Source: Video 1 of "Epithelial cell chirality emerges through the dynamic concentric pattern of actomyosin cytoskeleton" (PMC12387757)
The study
The authors culture single, isolated Caco-2 cells (human epithelial cells from a colorectal adenocarcinoma) sparsely on collagen-coated glass, film them live, and test how the cytoskeleton contributes to movements inside the cell.

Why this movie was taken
It is part of the basic description of single cells; the caption names no drug or knockdown. The cell expresses Lifeact-RFP, which labels F-actin. Left panel: differential interference contrast (DIC, grey). Right panel: Lifeact-RFP (red) of the same cell, described in the methods as a maximum projection of 7 spinning-disk confocal planes 0.5 µm apart. The overlaid line segment (red at left, yellow at right) is an analysis mark, not a cell structure; its two end dots mark tracked landmarks in the nucleus (the methods say two nucleoli, tracked by hand on DIC). Images were taken every 15 min; the printed clock runs from 0 to 420 min. Scale bar 20 µm.

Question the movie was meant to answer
How do the nucleus, the surrounding cytoplasm and F-actin of an isolated cell behave over several hours?

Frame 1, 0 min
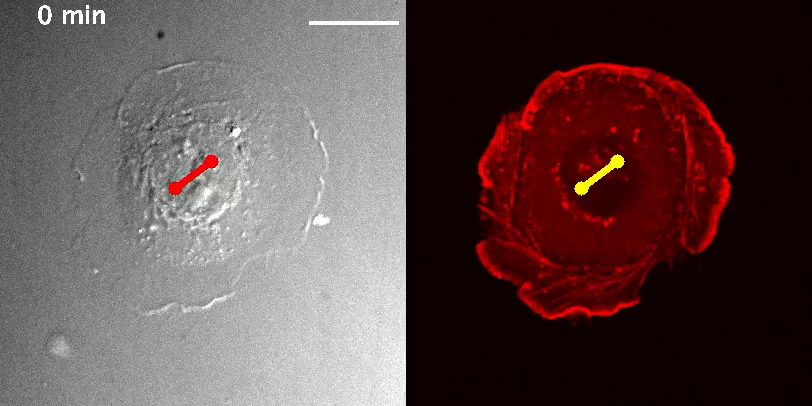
This Caco-2 cell has no neighbours, so it cannot build the cell–cell junctions that normally anchor an epithelial actin belt, and its cytoskeleton is organised around adhesion to collagen alone. In spread cells generally, Arp2/3-driven actin polymerisation pushes out lamellipodia, myosin II contracts the actin bundles behind them, and LINC complexes couple the nucleus to actin and microtubules, so forces in the cytoplasm can shift or turn it. The two tracked nucleoli provide an internal compass: the line joining them reports nuclear orientation as well as position, which can be compared with the cytoplasm and F-actin.

At the start the cell is well spread, more than 50 µm across, with a central nucleus surrounded by granular, organelle-rich cytoplasm and a thin, smooth lamella in DIC. Lifeact is strongest along several broad edge lobes on different sides, so protrusion is probably distributed around the cell rather than committed to one front. Inside these lobes, F-actin bundles curve along the border of the cell body, enclosing it in a nearly circular frame, while straighter fibres cross the lower lobe. Lifeact puncta lie near the nucleus, some in an arc along its border; they may be actin patches or actin-coated vesicles. One frame cannot show whether anything is moving.

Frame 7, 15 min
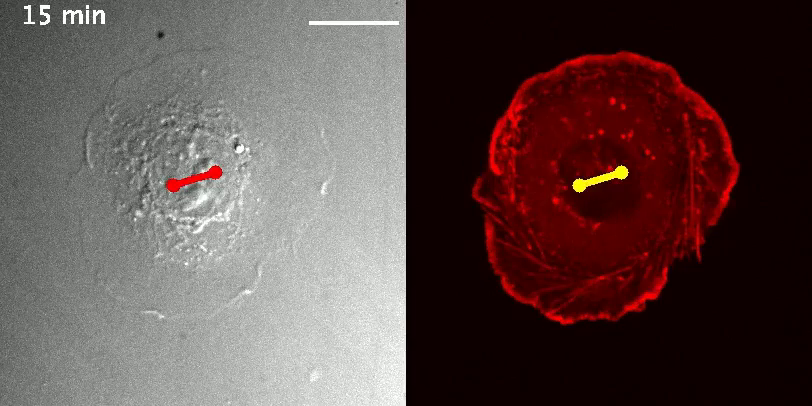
The nucleus is turning in place: the nucleolar line swings about 20° clockwise as viewed, while its midpoint shifts by less than about 1 µm and its length hardly changes. That fits rotation in the plane of the cell better than tilting or migration. The surrounding cytoplasm may be turning too, because a bright granule beside the nucleus in DIC moves in the same sense, although by a smaller angle, and the perinuclear Lifeact puncta shift in a way that fits but cannot be matched individually with certainty.

The actin edge remodels over the same interval. The upper lobe advances by roughly 2 µm, and the separate lower lobes now form one broad lamella, crossed by straight, oblique bundles. Actin polymerisation probably drives this spreading, while myosin II tension may align the bundles. Their oblique arrangement could supply a tangential force to the interior, but two frames cannot establish that link or show that the rotation persists.

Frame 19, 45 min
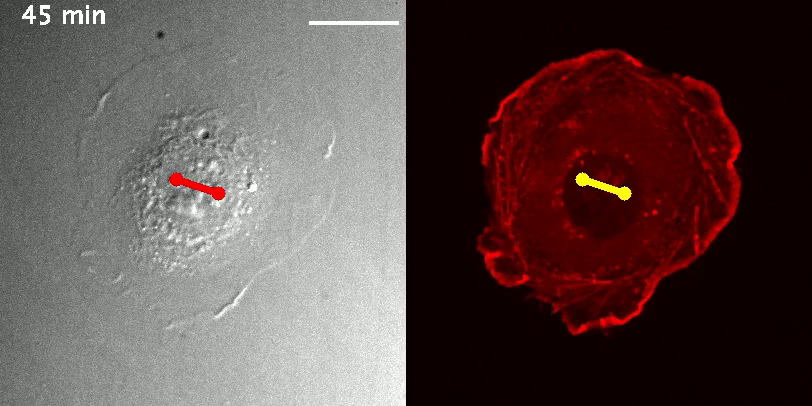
The nucleus keeps turning the same way at a nearly constant pace, about 35° clockwise over 30 min in two similar steps, so this is sustained rotation rather than a brief wobble. The cytoplasm beside it is carried along: the bright DIC granule sweeps about 35–45° around the nucleus, matching the nuclear turn rather than lagging as it seemed to earlier. Nucleus and nearby organelles therefore probably move as a mechanically coupled unit, though one granule cannot describe flow throughout the cytoplasm.

The cell edge does not turn as a rigid rim. The lower lamella retracts first on one flank, then on the other, leaving a narrower lobe, a small looped remnant and short spikes resembling retraction fibres, while the right-hand lobe persists. F-actin bundles now run along more of the cell-body border, and fans of oblique fibres remain outside it. Contractile actomyosin there could drag the interior round, but microtubule motors remain an alternative.

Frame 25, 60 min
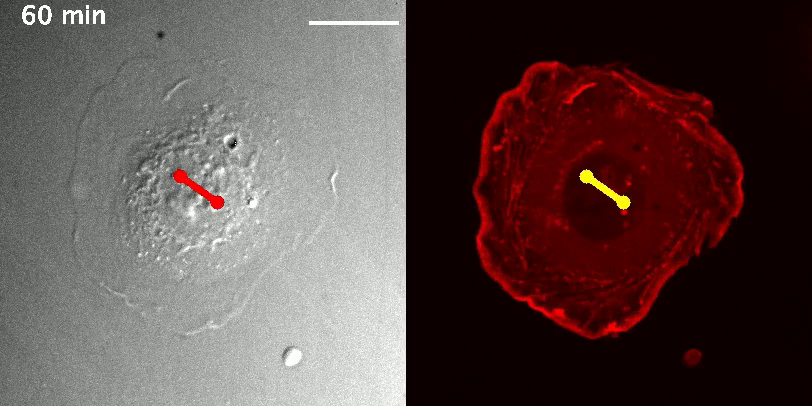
The nucleus keeps turning clockwise in place: the nucleolar line swings about another 17° while its midpoint shifts less than 1 µm, close to the earlier pace. Two landmarks now sample the cytoplasm. The bright granule sweeps about 15°, matching the nucleus, while a dark-centred vacuole on another side moves roughly 25–30° the same way. This makes wider cytoplasmic rotation more likely, but the unequal angles suggest that organelles can slip relative to the nucleus rather than being rigidly locked to it.

The cell also redistributes protrusion. A broad lamella fills in along the left and lower-left margin, replacing the small looped remnant, while the upper and upper-right edge withdraws, leaving frayed bundles nearly parallel to the border. Arp2/3-driven assembly probably extends one side as actomyosin tension and adhesion release pull back the other. A bright actin arc, matched by a DIC ridge, is probably a membrane ruffle. Rotation continues despite this reshuffling, so it apparently does not need one fixed protrusion.

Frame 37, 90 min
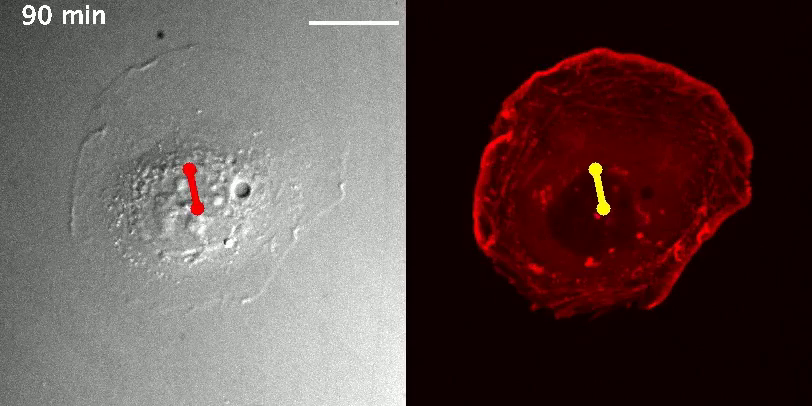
The nucleus goes on turning clockwise, about 20° and then 23° on the nucleolar line, and it now also drifts. The line shortens by about a tenth at the same time, so its slightly larger steps need not mean a faster nucleus. The Lifeact-poor outline moves roughly 3–4 µm toward the lower margin although the nucleolar midpoint shifts only about 1 µm. The tracked pair sits off-centre, so that midpoint, which earlier notes used to argue for turning in place, can miss translation. The bright granule and the vacuole sweep the same way by roughly 35–55°, depending on the centre chosen, so nucleus and cytoplasm still turn together. The vacuole also swells from about 2 to 3 µm and leaves a hole in the Lifeact signal, as a fluid-filled compartment would.

The cell swaps its protrusive and retracting sides. The frayed upper-right border fills in as a continuous, Lifeact-rich lamella and the top advances about 3 µm, while the lower margin pulls back several micrometres, leaving ragged bundles. By 90 min, F-actin arcs run parallel to the new edge. Retrograde actin flow probably gathers them, and could push the nucleus rearward as in other spread cells. Rotation outlasts this reversal, suggesting that its direction is not set by whichever edge is protruding.

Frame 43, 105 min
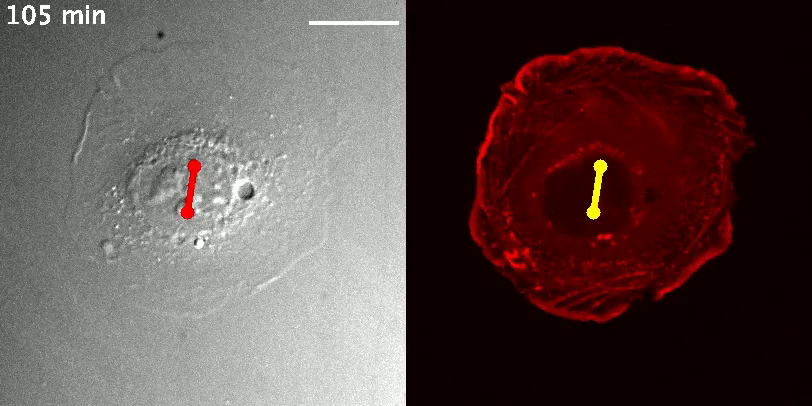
The nucleus keeps turning clockwise, with the nucleolar line swinging another 20° or so, near the established pace, and the cytoplasm turns with it. The bright granule sweeps roughly 25–30° beneath the nucleus, with Lifeact puncta beside it. The vacuole on the right barely shifts in the dish, but the Lifeact-poor nuclear outline returns upward by about 3–4 µm past it, so relative to the nuclear centre the vacuole still advances by roughly 15°. Measured against the almost stationary nucleolar midpoint it would seem to stall, which shows how far such angles depend on the centre chosen. The nucleolar line lengthens by about a fifth, regaining what it lost by 90 min. Rigid rotation in the plane cannot explain this; the nucleus may be tilting or deforming, or the nucleoli may shift inside it, and tracking error could contribute.

The cell again trades protrusion for retraction: the ragged lower margin regains a continuous rim crossed by oblique bundles, and the lower-right edge advances about 4 µm, while the right and upper-right flank withdraws by a similar amount and frays. Actin polymerisation and local contraction probably alternate here. A dotted F-actin arc now caps the upper nuclear border, perhaps linking it to the turning cytoplasm or just marking crowded organelles.

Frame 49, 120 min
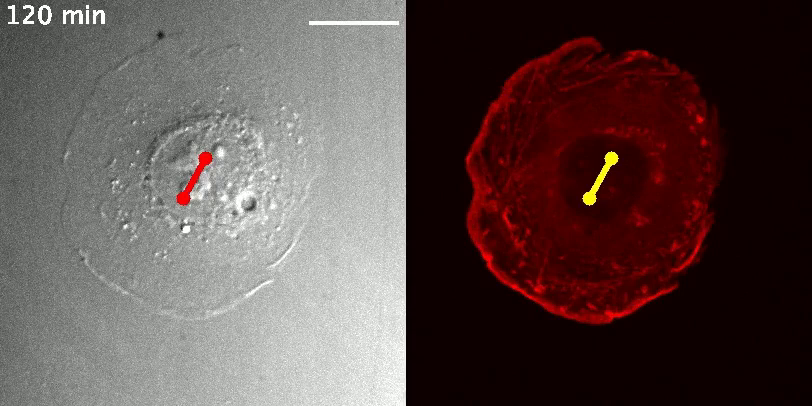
The nucleus keeps turning clockwise, with the nucleolar line swinging about another 20°, but it now clearly translates as well: its Lifeact-poor outline moves roughly 5 µm up and right, and this time the nucleolar midpoint follows by nearly 3 µm. The line keeps close to the length it had in the first hour, so the short phase around 75–90 min looks like a transient tilt, shape change or tracking error rather than the start of a trend. The bright granule and vacuole each sweep roughly 20–35° the same way, depending on the centre chosen, and the dotted F-actin arc shifts clockwise along the nuclear border.

The cell withdraws its upper-right flank by about 5 µm, leaving Lifeact puncta along a thin margin, while the left margin advances by about 2 µm and the lower rim becomes smoother. The oblique lower bundles largely disappear as long straight ones appear at upper left. The nucleus thus moves toward the retracting flank, perhaps pushed by actin flow from the opposite side or pulled by contraction there. Rotation continues despite this bundle rearrangement, so no single fixed bundle set seems to drive it.

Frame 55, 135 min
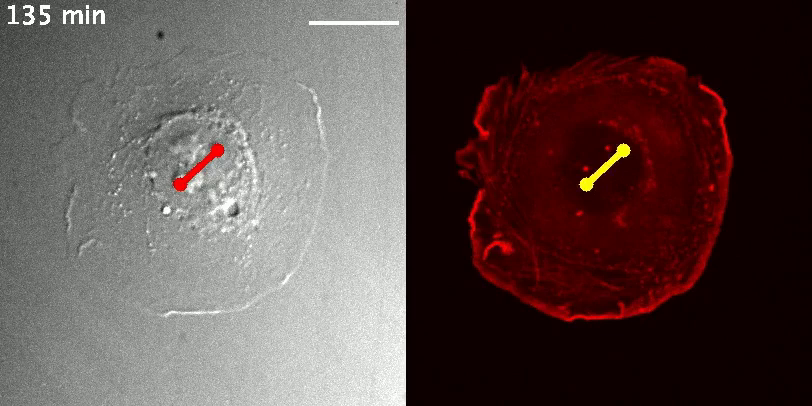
The nucleus keeps turning clockwise at its established pace, with the nucleolar line swinging about 18°, and nearby cytoplasm turns with it: the bright granule and the vacuole each sweep roughly 20–25°. The dotted F-actin arc now reaches further down the right nuclear border, which also fits a shared rotation. The line lengthens by another 10% or so, so a gradual change in nuclear tilt or shape remains plausible.

The nucleus also moves about 2–3 µm upward, as judged from both outline and midpoint, while the top margin withdraws by about 4 µm. As at 120 min, it shifts toward a retracting side, fitting a pull from local contraction or a push by flow from elsewhere.

The right flank reverses, rebuilding a smooth, Lifeact-rich lamella 2–5 µm further out, while the upper-left margin frays into spikes. F-actin arcs now line the cell body behind the new lamella, probably gathered by retrograde flow. A curved actin band at lower left, matched by a DIC ridge, is probably a ruffle.

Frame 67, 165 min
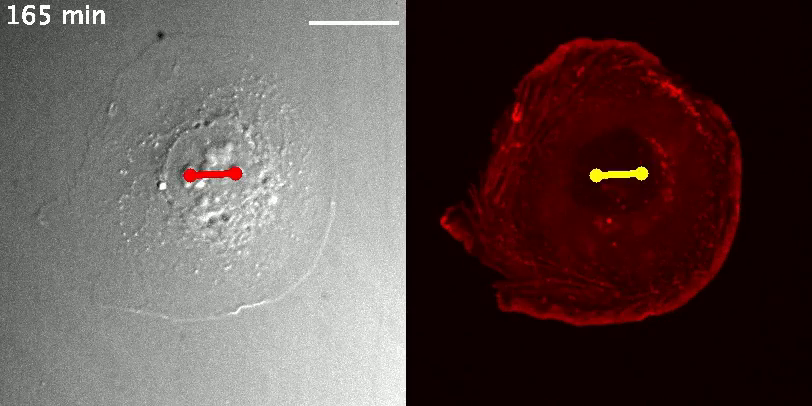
The nucleus turns clockwise by about 19° and then 21°, bringing the summed rotation since the start past 200°. More than half a turn in one direction argues against a wobble around a fixed elastic tether; the driving cytoskeleton probably turns too, or its nuclear links slip and re-form. The bright granule sweeps about 40°, so adjacent cytoplasm keeps pace. The vacuole is still distinct at 150 min but smaller, and it has advanced by less than 10° while the nucleus turned 19°, so it lags; by 165 min it can no longer be identified and may have shrunk, emptied or left the focal plane. The nucleolar line loses about 10% of its length early on, returning to its usual value.

The left margin first fills in as a smooth lamella, then withdraws by up to 6–7 µm, leaving a pointed remnant that is probably still adherent. The upper-right flank also retracts, while the top pushes out 4–5 µm and the right edge about 3 µm. The nucleus shifts roughly 3 µm rightward, away from the retracting left side, which weakens the earlier idea that it follows retraction. Oblique bundles now line the upper-left border and could carry tangential tension.

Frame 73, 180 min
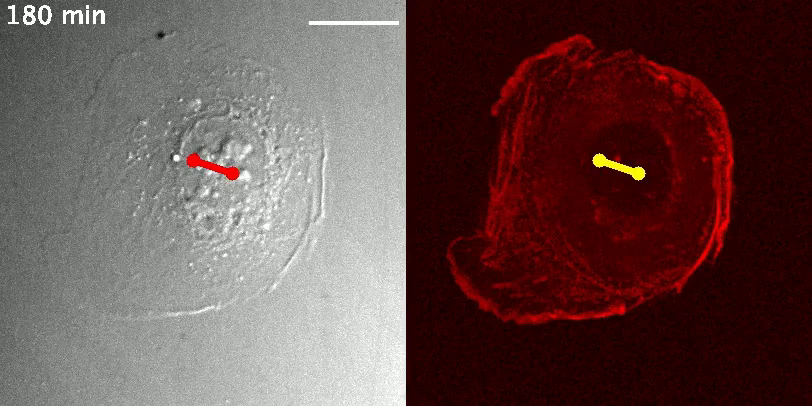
The nucleus keeps turning clockwise, the nucleolar line swinging about 20°, and adjacent cytoplasm travels with it: the bright granule sweeps roughly 25–30° around the upper-left nuclear border. The Lifeact-poor outline moves about 3–4 µm rightward, whereas the nucleolar midpoint rises less than 2 µm and its line shortens by about 10%. The nucleus is therefore translating while it turns, and probably tilting or deforming again.

The cell refills its retracted lower-left margin with a broad lamella and pushes out the upper-left and upper-right borders by about 3–5 µm, probably by renewed actin assembly. The top edge between them notches inward and the right to lower-right rim withdraws by about 2–4 µm, leaving doubled F-actin bands matched by DIC ridges. The nucleus now moves toward a withdrawing side, so its drift has no consistent relation to retraction. Long bundles align with the left cell-body border, replacing many oblique ones, yet the pace is unchanged, which weakens the idea that those oblique bundles drove the rotation.

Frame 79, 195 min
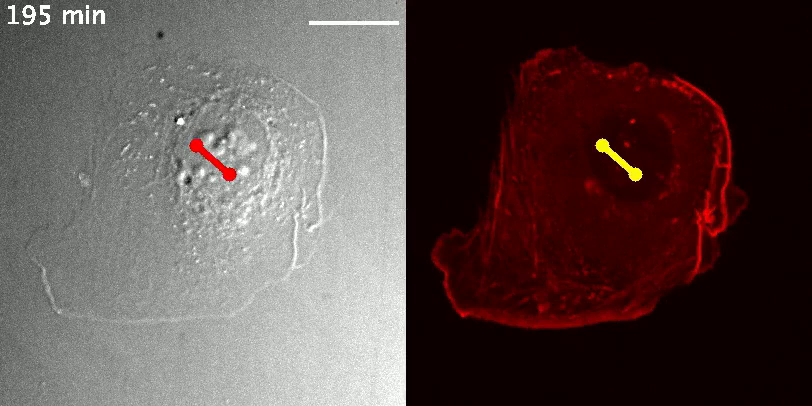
The nucleus keeps turning clockwise at an unchanged pace: the nucleolar line swings about 22°, as in the previous interval, taking the summed turn to a little over 255°. The bright granule sweeps about 30° around the nuclear centre, so the adjacent cytoplasm at least matches it. The Lifeact-poor outline also shifts about 2–3 µm upward while the nucleolar midpoint rises less than 2 µm. The line regains most of the length it had just lost, so that shortening was brief and need not reflect a lasting tilt.

The cell withdraws its upper-left lobe and top edge by about 2–5 µm while spreading at lower left by up to about 9 µm. Lifeact concentrates along the leading rim there, consistent with actin assembly pushing the membrane. On the right, the smooth F-actin bands break into offset segments with a kinked, Lifeact-rich knot, and a faint lamella extends 2–3 µm beyond them. These bands, matched by DIC ridges, are probably ruffles or a buckled older edge that new protrusion bypasses. Rotation survives this disruption, so it apparently does not require an unbroken peripheral actin ring.

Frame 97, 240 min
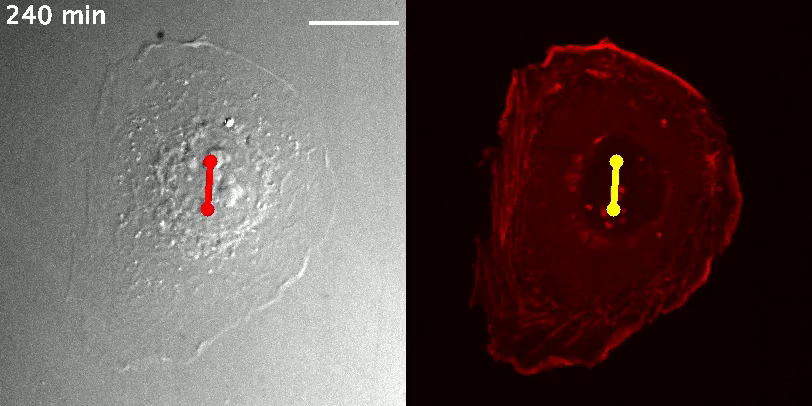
The nucleus turns clockwise by another 50° or so on the nucleolar line, in fairly even steps of about 17–18° per 15 min, bringing the summed rotation to roughly 310°. These steps are a little smaller than the 22° before, but the internal DIC texture of the nucleus and the bright granule both turn about 60° over the interval, so a real slowing is doubtful. The line also lengthens by nearly a fifth at 210 min and then loses about half of that gain, so the nucleolar pair by itself is an imperfect clock. Adjacent cytoplasm still turns with the nucleus.

Translation is less steady. The nucleus first shifts slightly upward, then moves about 7 µm toward the lower margin, in both outline and nucleolar midpoint. This brings it nearer the cell centre, so separate centring forces, from actin flow or microtubules, may act alongside those turning it.

The cell rebuilds its disrupted right edge as a smooth lamella, extends its lower margin by up to about 10 µm, and withdraws the lower-left lobe by a similar distance, leaving spikes. Long F-actin bundles now crowd the straightened left flank, probably under tension. The cell becomes D-shaped, yet the nucleus keeps turning at much the same rate, which argues against a strong dependence on overall cell outline.

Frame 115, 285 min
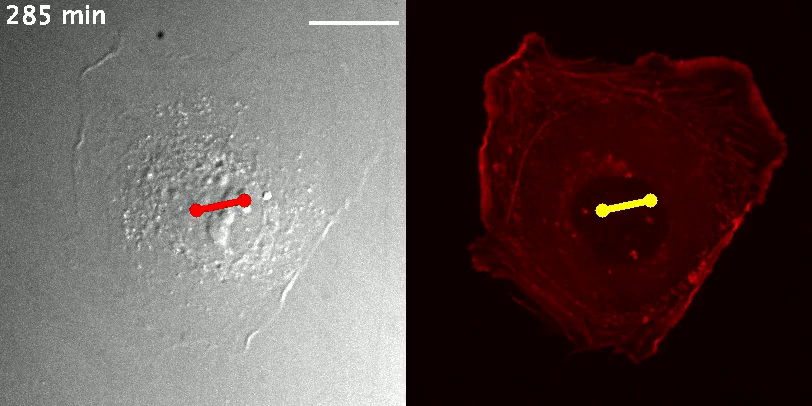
The nucleus keeps turning clockwise and has now completed more than one full turn, about 385° summed on the nucleolar line. Any persistent nucleus–cytoskeleton links must therefore turn with it or keep breaking and re-forming. The line itself seems to speed up, by about 17°, then 28°, then 30° per 15 min, but the bright folds and texture inside the nucleus in DIC turn only about 14°, 22° and 18–20°, close to the usual pace. The two landmarks therefore probably shift relative to the rest of the nucleus, by real nucleolar movement, local deformation or tracking error, and the nucleus as a whole does not clearly accelerate. The bright granule sweeps about 55–60°, matching the nuclear interior, and Lifeact puncta pass as a group from the left nuclear border to the top. Cytoplasm and nucleus thus still turn together, with no good evidence of shear between them. The nucleus also drifts about 8 µm toward the lower margin, mostly before 270 min.

The cell becomes polygonal as it extends a broad upper-right lamella by about 11 µm and withdraws its lower-left lobe by a similar distance. The straight left bundles thin out, leaving a long F-actin arc around the cell body. The nuclear interior keeps its pace through this rearrangement, so the straight left bundles neither drive rotation nor visibly hold it back.

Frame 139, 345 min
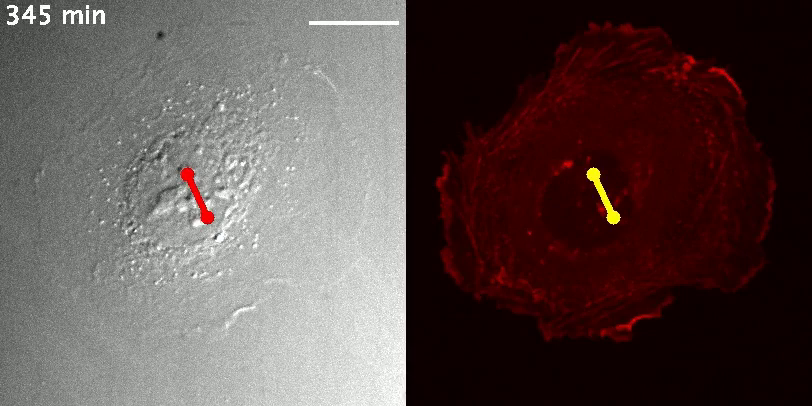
The nucleus keeps turning clockwise at much the same pace. The nucleolar line swings about 17°, 14°, 22° and then 24° per 15 min, bringing the summed rotation to roughly 460°, while the folds and texture inside the nucleus in DIC turn about 80° in all, nearly the same total in differently spaced steps. Between 300 and 315 min the interior turns nearly 30° when the line turns only 14°, so the line gives back the lead it gained before 285 min; the nucleoli or their marks probably wandered around a steadily turning nucleus. The line lengthens by about 12% by 315 min, then shortens again, which fits such wandering as well as a reversible tilt or deformation. The bright granule sweeps about 65–75°, so adjacent cytoplasm keeps close to the nucleus. The nucleus also drifts roughly 5–8 µm leftward.

The cell loses its polygonal outline, extending its left flank by about 9 µm, mostly by 315 min, and filling in the straight lower-right side, then withdrawing its upper-left corner to leave spikes. The upper F-actin bundles go from nearly horizontal to oblique along this withdrawing edge, a change in orientation opposite to the nuclear turn. The peripheral actin therefore remodels rather than turning rigidly with the interior, though its contraction or flow could still supply torque.

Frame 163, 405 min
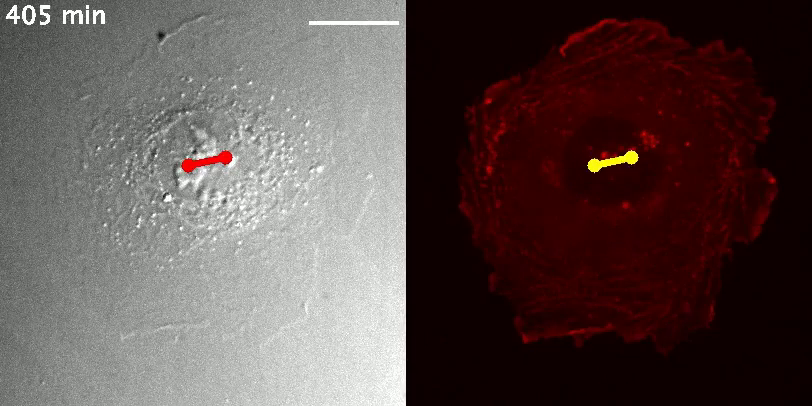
The nucleus keeps turning clockwise, bringing the summed rotation to roughly 565°, just over one and a half turns. The nucleolar line swings about 22°, 21°, 25° and then 35° per 15 min, but in the last step the folds and texture inside the nucleus in DIC turn only about 22°, so the apparent final burst is not a turn of the whole nucleus. The line shortens by about 25% between 375 and 390 min and stays short, while the nuclear outline keeps its size of roughly 20 by 22 µm. A tilt large enough to cause that shortening should have narrowed the outline, so the nucleoli have more probably moved within the nucleus, or their marks are imprecise. The bright granule sweeps about 75–90° around the nuclear centre, and clustered Lifeact puncta pass over the top of the nucleus toward its upper right, so nearby cytoplasm goes round with it.

The nucleus also drifts roughly 8–10 µm, mainly upward.

The cell fills its marginal notches to become nearly round by 360–390 min, with F-actin bundles along its border, then turns angular as the right side splits around a lobe and the left bundles break up. The nuclear interior shows no matching change of pace, so this movie gives no sign that loosened peripheral actin eases the turning.

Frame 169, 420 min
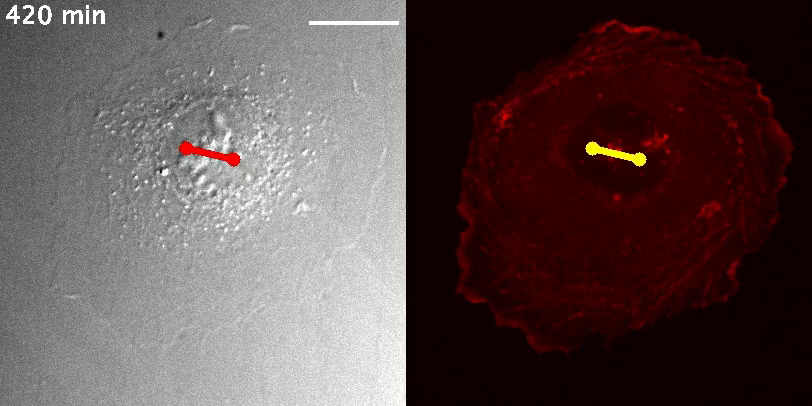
The nucleus is still turning clockwise at the end of the film: the nucleolar line swings about 25° and the DIC texture inside the nucleus about 22°, bringing the summed rotation to roughly 590°, or about 21° per 15 min on average. The line's length rebounds by about a quarter while the nuclear outline stays broad, so the preceding shortening was reversible and probably local to the nucleoli or their marks. The bright granule, the Lifeact cluster at the nucleus's upper right and a single punctum below it all move clockwise, by roughly 10–25°, so the cytoplasm turns with the nucleus on several sides. The nucleus also drifts about 2 µm upward.

The cell fills the notches around its right lobe and extends its lower-left margin by up to about 7–10 µm, while its lower-right corner withdraws by about as much, restoring a rounder outline. Oblique F-actin bundles now parallel the lower-right border, probably under tension. The cell ends up covering about one and a half times its starting area, roughly 2,500 growing to 3,900 µm², and the nuclear outline has widened from about 17 to over 20 µm, so net spreading accompanied all the local edge reversals. Over seven hours, rotation kept one direction while the actin edge repeatedly rebuilt itself; this movie cannot identify the motor.

